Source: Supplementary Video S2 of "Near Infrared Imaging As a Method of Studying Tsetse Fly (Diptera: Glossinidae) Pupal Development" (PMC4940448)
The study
The authors test near-infrared (NIR) photography and time-lapse video as a way to follow development inside the closed puparium of living flies without dissection. The main subject is the tsetse fly Glossina palpalis gambiensis, with the aim of improving sex sorting before emergence; other flies are imaged to see whether the method applies more widely.

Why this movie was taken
It is the example from another species, the house fly Musca domestica, with pupae from a laboratory colony. Two puparia lie side by side in one view. No treatment, stain or fluorescent marker is described; the image is grey-level NIR. The paper's video set-up, described for tsetse, is a digital USB camera without NIR filter, with 850 nm LEDs; it is probably the same here. The time-lapse covers 24 h in 365 frames; the frame interval for this movie, the age and sex of the pupae, and the scale are not stated.

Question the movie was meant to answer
What, if anything, can be seen inside living house fly puparia under NIR light, and does it change over 24 h?

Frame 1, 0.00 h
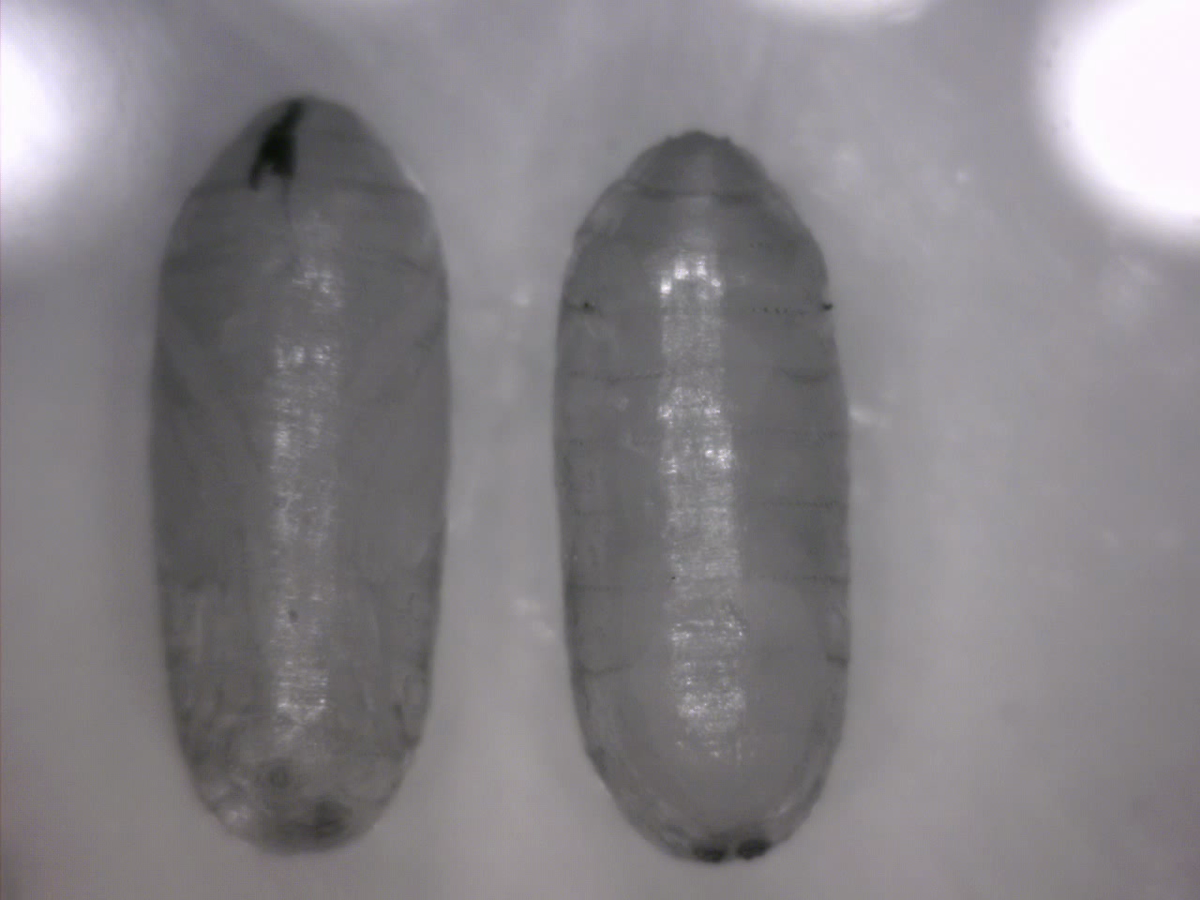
Each puparium is the hardened, tanned skin of the last larval stage. Inside it the fly separates from that skin, everts its head, legs and wings as a pupa, and then builds the adult within the pupal cuticle. Larval tissues break down while imaginal cells form adult organs; bristles and cuticle darken late. Tanned puparium usually hides this, but it passes much of the NIR light, whereas dense melanin still absorbs it. The experiment asks whether development shows through over 24 h.

Both animals seem to have already pupated. One lies probably belly-up: the dark forked body at its head end is most likely the cast larval mouthhook skeleton, and faint oblique bands along the thorax are probably folded leg and wing sheaths. Its neighbour probably lies back-up, with the two larval posterior spiracles as dark plates at the tail. The paired dark points on its flanks fit the pupal respiratory horns, which in house flies pierce the puparium after pupation. A pale, rounded abdomen sits inside its shell with a clear rim at the tail, as expected once the pupa has detached.

Neither fly shows dark bristles or patterned adult cuticle, which suggests that melanization has not begun. Age and sex cannot be read, and one still frame cannot confirm that they are alive.

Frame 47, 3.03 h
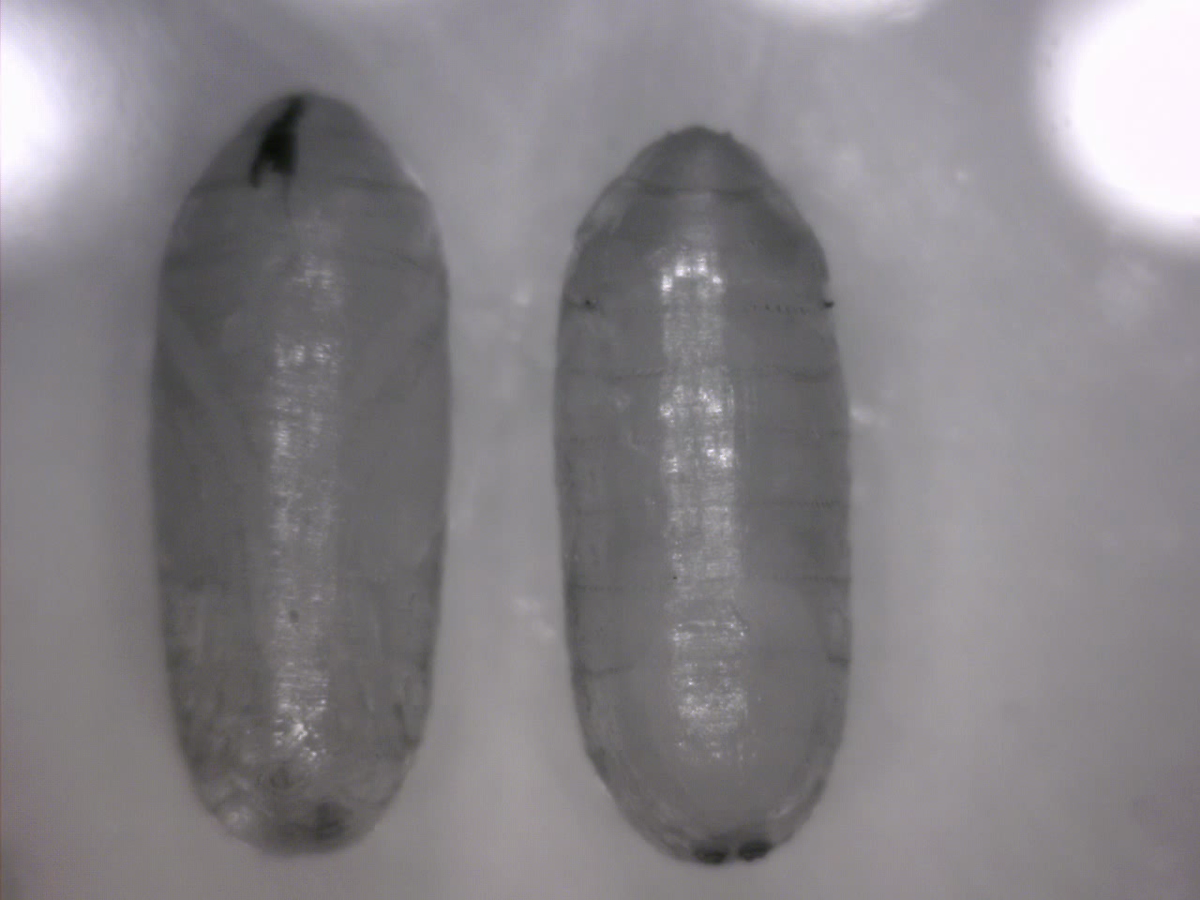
The back-up animal is already changing inside its shell: the two sides of its presumed head return about 3-5% less NIR than at the start, falling slowly and steadily from the first hour, while its thorax and abdomen do not change measurably. A paired change there suits the developing compound eyes, but it is still too faint to show an outline. Neither fly gains bristles or adult cuticle pattern, so melanization has not shown through. Three hours is only a few percent of house fly pupal life, usually some five to six days in warm conditions.

The most obvious change lies nearer the shell. A pale patch with an oblique edge, beside the midline behind the presumed respiratory horns, shrinks and is gone by about 1 h; the segment border it interrupted becomes nearly continuous, and fine lengthwise lines appear nearby. A film of fluid or gas between pupa and puparium has probably retreated, with or without slight drying and creasing. Neither requires pupal movement, so life remains unproven.

The belly-up animal keeps its appendage sheaths and mouthhook remnant unchanged.

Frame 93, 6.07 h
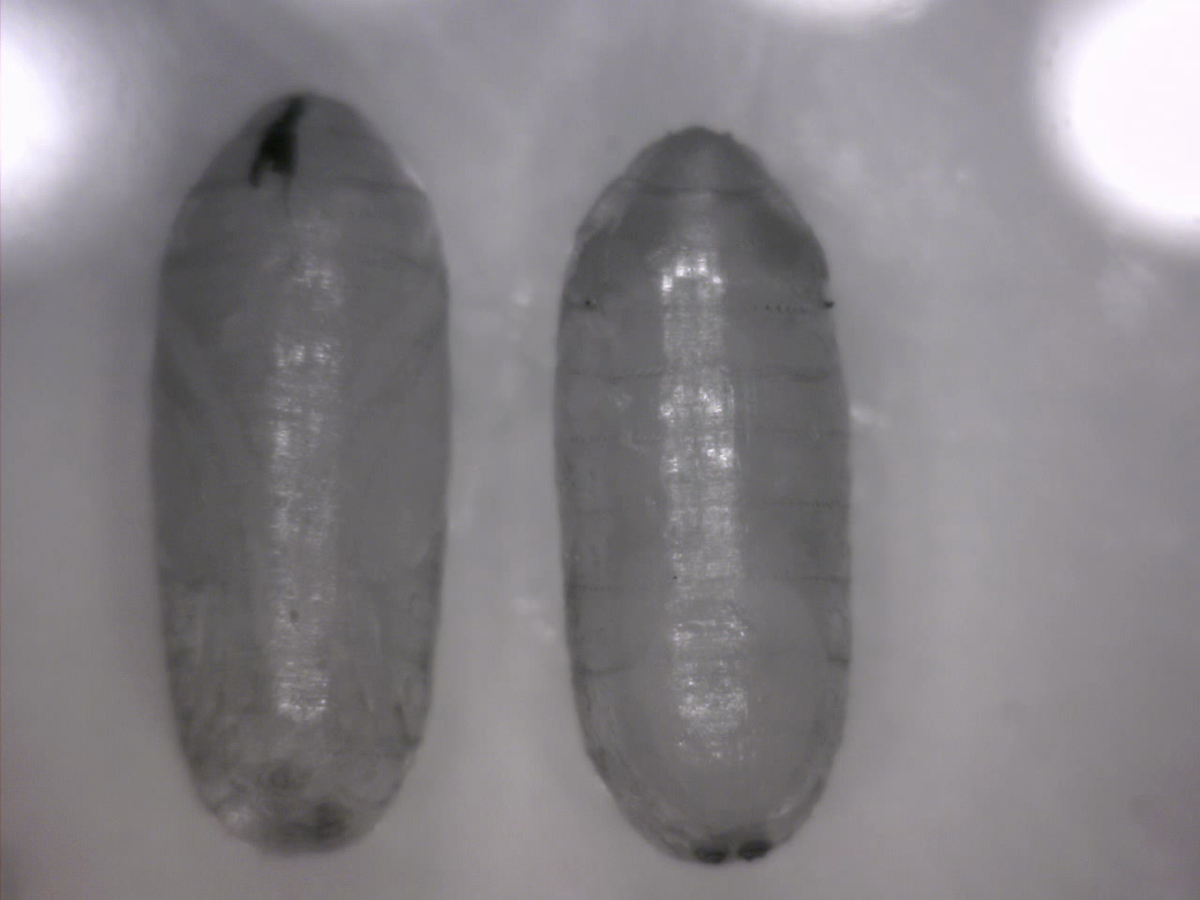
In the back-up animal, two lateral parts of the presumed head go on absorbing or scattering differently, so internal change now shows through clearly. The diffuse shadows, one on each flank just ahead of the presumed respiratory horns, are now about 9-11% darker than at the start, having deepened at a nearly constant rate, while the midline between them has lost only about 2%. The compound eyes should lie about there. In tsetse pupae under similar NIR light, the eyes darken while the rest of the body is still largely unmelanised (PMC10191111), so maturing eyes are the likeliest reading. Early eye pigments probably absorb little at 850 nm, so clearing of scattering fat or fluid shifting in the head remains possible. The edges are too soft for bristles or sclerotized plates.

Its thorax and abdomen have not begun to differ more than they did at the start, so the change is confined to the head.

The belly-up animal keeps its mouthhook remnant and appendage bands in place. Bright glints at its tail fade between about 4 and 5 h, leaving a smoother, hazier area, probably because the shell surface dried or the tissue–shell gap changed. Growth cannot be inferred from that.

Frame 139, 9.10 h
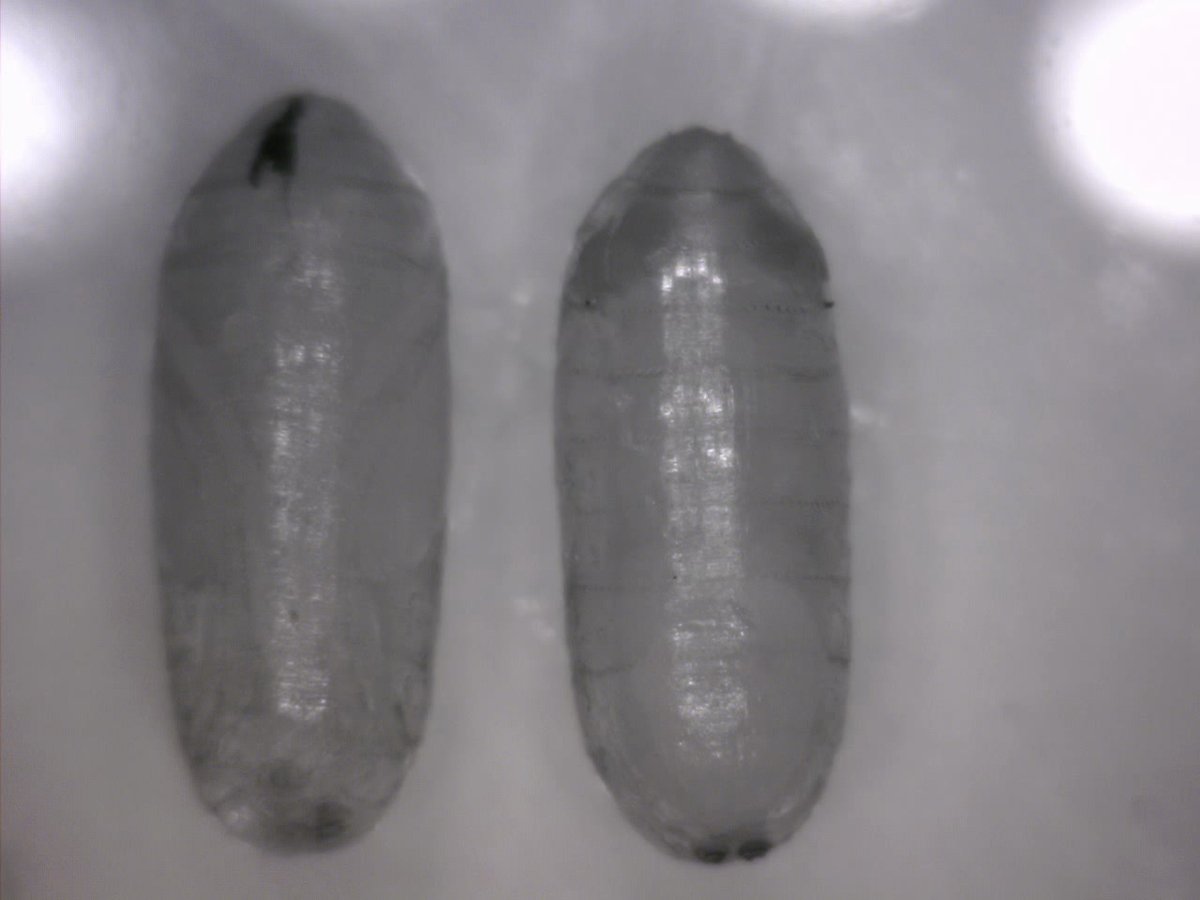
In the back-up animal, the paired change at the sides of the head continues at an unchanged rate and follows body form. Each flank shadow ahead of the presumed respiratory horns is a rounded patch, now about 14-17% darker than at the start, while the midline between them has lost only about 4%. The rear edges sharpen against the paler, rounded front of the thorax, and the horns and shell borders stay in place. A steady change within a fixed shell favours an internal cause over creasing.

Two lateral patches with a paler bridge suit the compound eyes, joined at their rear edges into a crescent by the outline of the thorax behind. In largely reflected light, tissue or fluid that scatters less also looks dark, so larval fat leaving the sides of the head could contribute as well as pigment.

The belly-up animal keeps its appendage sheaths as they were. At most a trace of darkening, 1-2%, is present on one side of its head, too faint to see reliably by eye. The two flies may differ in age, or the view may hide the change. Neither shows bristles.

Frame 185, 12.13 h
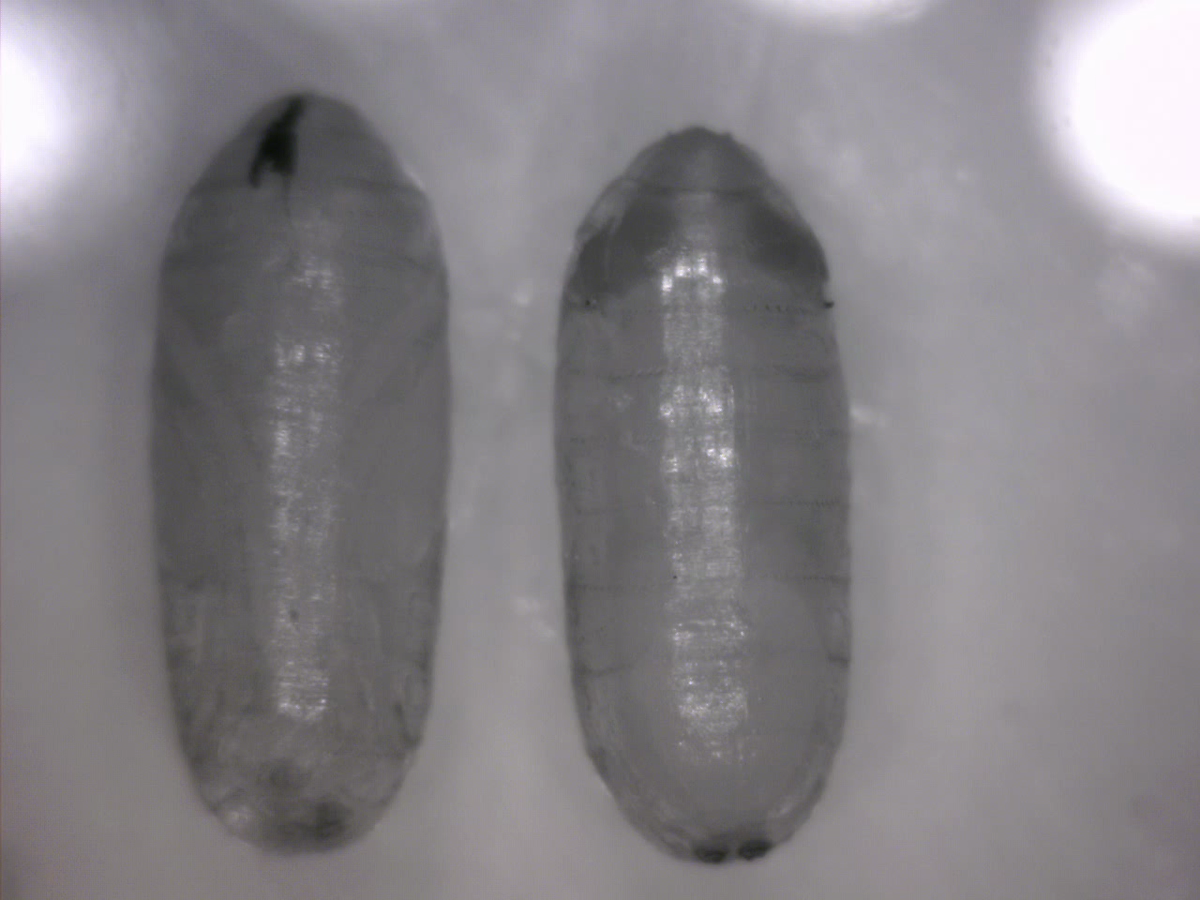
The back-up animal continues the same slow change at the sides of its head, by deepening it rather than spreading it. The paired patches ahead of the respiratory horns, now about 19-24% darker than at the start, gain contrast evenly from frame to frame, and their rear edges become crisper against the paler, rounded thorax. With no sudden step, and with the horns and shell seams fixed, a gradual change in tissue fits better than a pupal movement or an abrupt shift of gas.

The thorax probably still holds scattering fat body and growing flight muscle, and hardly changes. Maturing eyes remain the likeliest source of the lateral patches, helped perhaps by larval fat leaving the sides of the head; no facets can be made out, so pigment is not established.

The belly-up animal is probably starting the same process. Two very faint patches lie at the sides of its head, just behind the front shell border, about 4% darker on one side and 1% on the other. Its appendage sheaths and mouthhook remnant keep their places. Neither fly shows bristles, so late melanization still has not become visible halfway through the recording.

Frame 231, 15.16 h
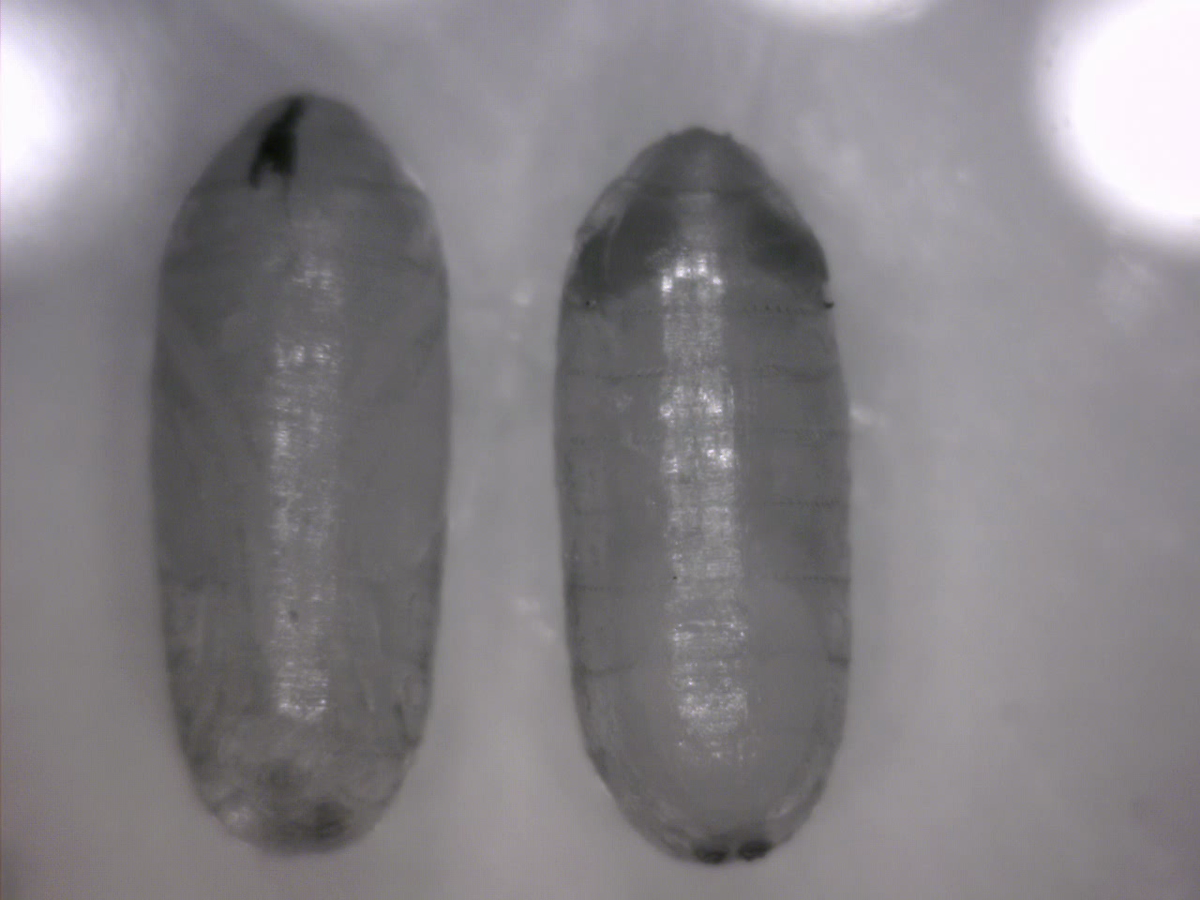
Both flies now show darkening at the two sides of the head, as expected if their compound eyes are maturing, with the back-up animal further along. In it the lateral patches ahead of the respiratory horns are about 26-33% darker than at the start, and on the more exposed side a rounded inner border stands out against the paler midline. In the belly-up animal, the patches at the sides of the head, just behind the front shell border, have strengthened to about 6% on one side and 2% on the other. The same paired change in two animals seen from opposite faces argues against creasing or fluid in one shell. Screening pigment alone may explain it poorly at 850 nm; densely packed, less scattering eye tissue, or clearing of larval fat around it, could contribute. No facets are resolved, so this remains probable only.

From about 14.5 h the front end of the back-up animal's head also begins to darken, roughly ten times faster than before, and the midline follows. This second, quicker change does not suit the eyes and may be the first pigmentation of the front of the head.

Its thorax and abdomen hold their outlines, and the belly-up animal keeps its appendage sheaths and mouthhook remnant. Neither fly shows distinct bristles or body melanization.

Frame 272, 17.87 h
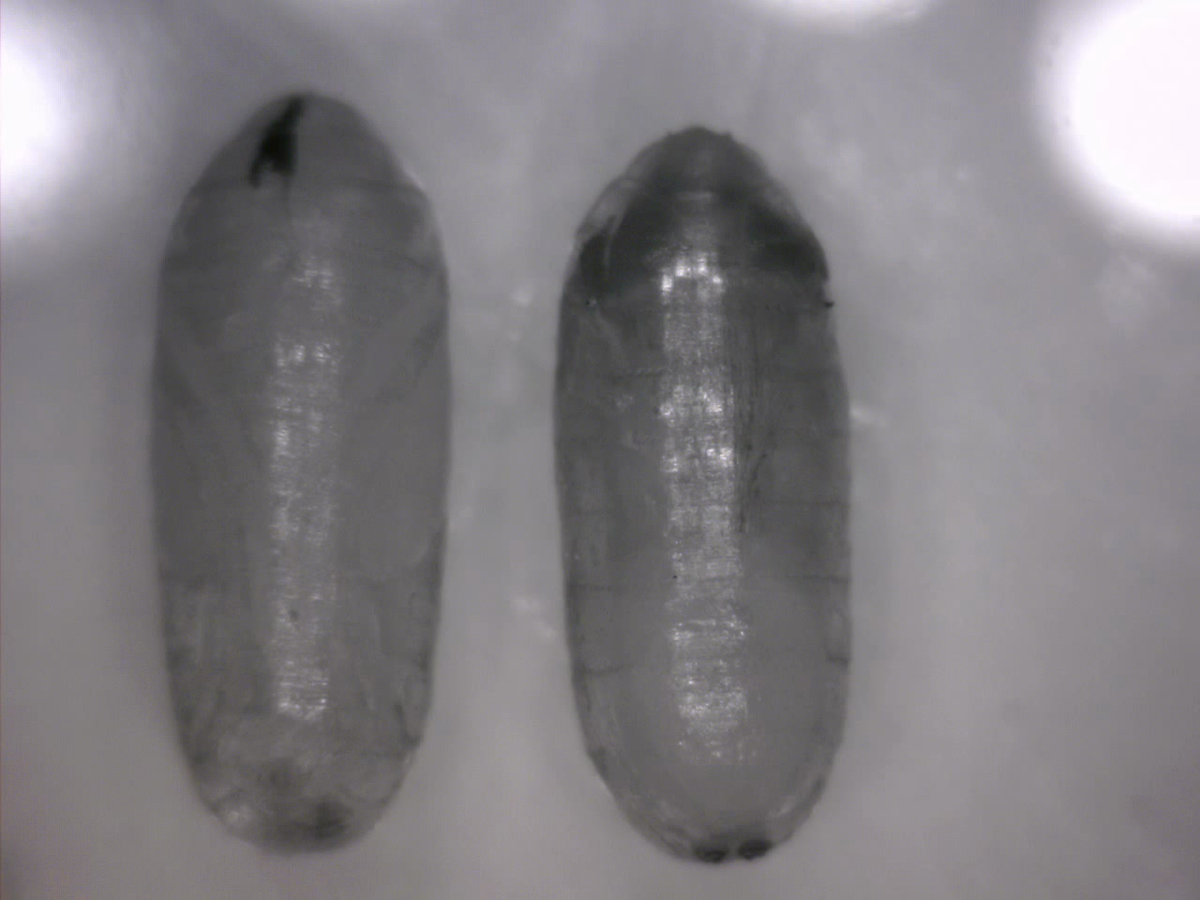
The back-up animal has probably begun to melanize its adult bristles. Fine dark points appear beside the midline of the thorax from about 15.5-16 h and lengthen, without shifting, into narrow rows of lengthwise strokes by about 17-18 h. That suits the rows of bristles on a house fly's back, and in other flies bristles darken before most of the body cuticle, as phenoloxidases turn catechols into melanin. Pigment probably shows first at the bristle bases and then along shafts that had already grown. Creasing would not explain why the whole thorax also darkens, by about 15%, while the abdomen hardly changes.

The front end and midline of the head darken quickly over the same hours, and the eye regions more than double their earlier rate. In the horn fly, another muscid, most head and thorax bristles and the ptilinum, the sac at the front of the head, start to melanize together (PMC3465833); something similar probably happens here on top of eye maturation. This suggests a late pharate adult, and such patterned progress makes it likely that the animal is alive.

The belly-up animal shows no bristles, although its back is hidden. Its paired eye patches deepen further, to about 8% and 3%, so it is probably younger but also developing.

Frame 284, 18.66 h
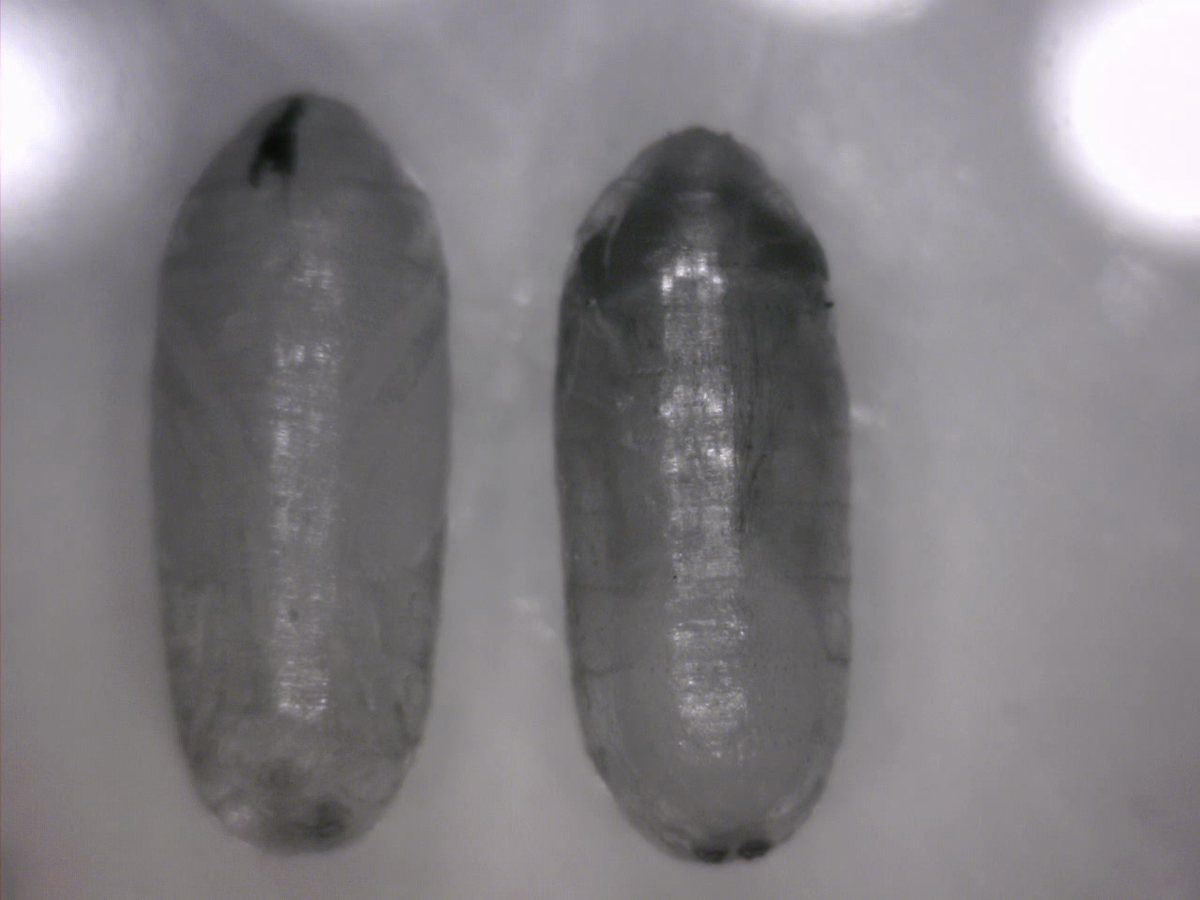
Bristle melanization in the back-up animal is probably continuing and may be starting to reach the abdomen. The lengthwise strokes on the thorax darken in place, and the thorax between them darkens gradually too, so its boundary with the paler abdomen stays clear. A faint row of fine dots now crosses the abdomen, where little showed at 17.87 h. Its even spacing suits small bristles along the hind margin of an abdominal plate, and would extend the front-to-back order. Larval spinules on a shell border could look similar, so the row needs to strengthen before I trust it.

The general thoracic darkening could come from many fine hairs too small to resolve, from pigment in the cuticle itself, or from less scattering tissue beneath. Nothing shifts within the shell, so a local chemical change fits better than movement.

The belly-up animal keeps its appendage sheaths without visible bristles, and its eye patches go on deepening slowly, consistent with a younger fly.

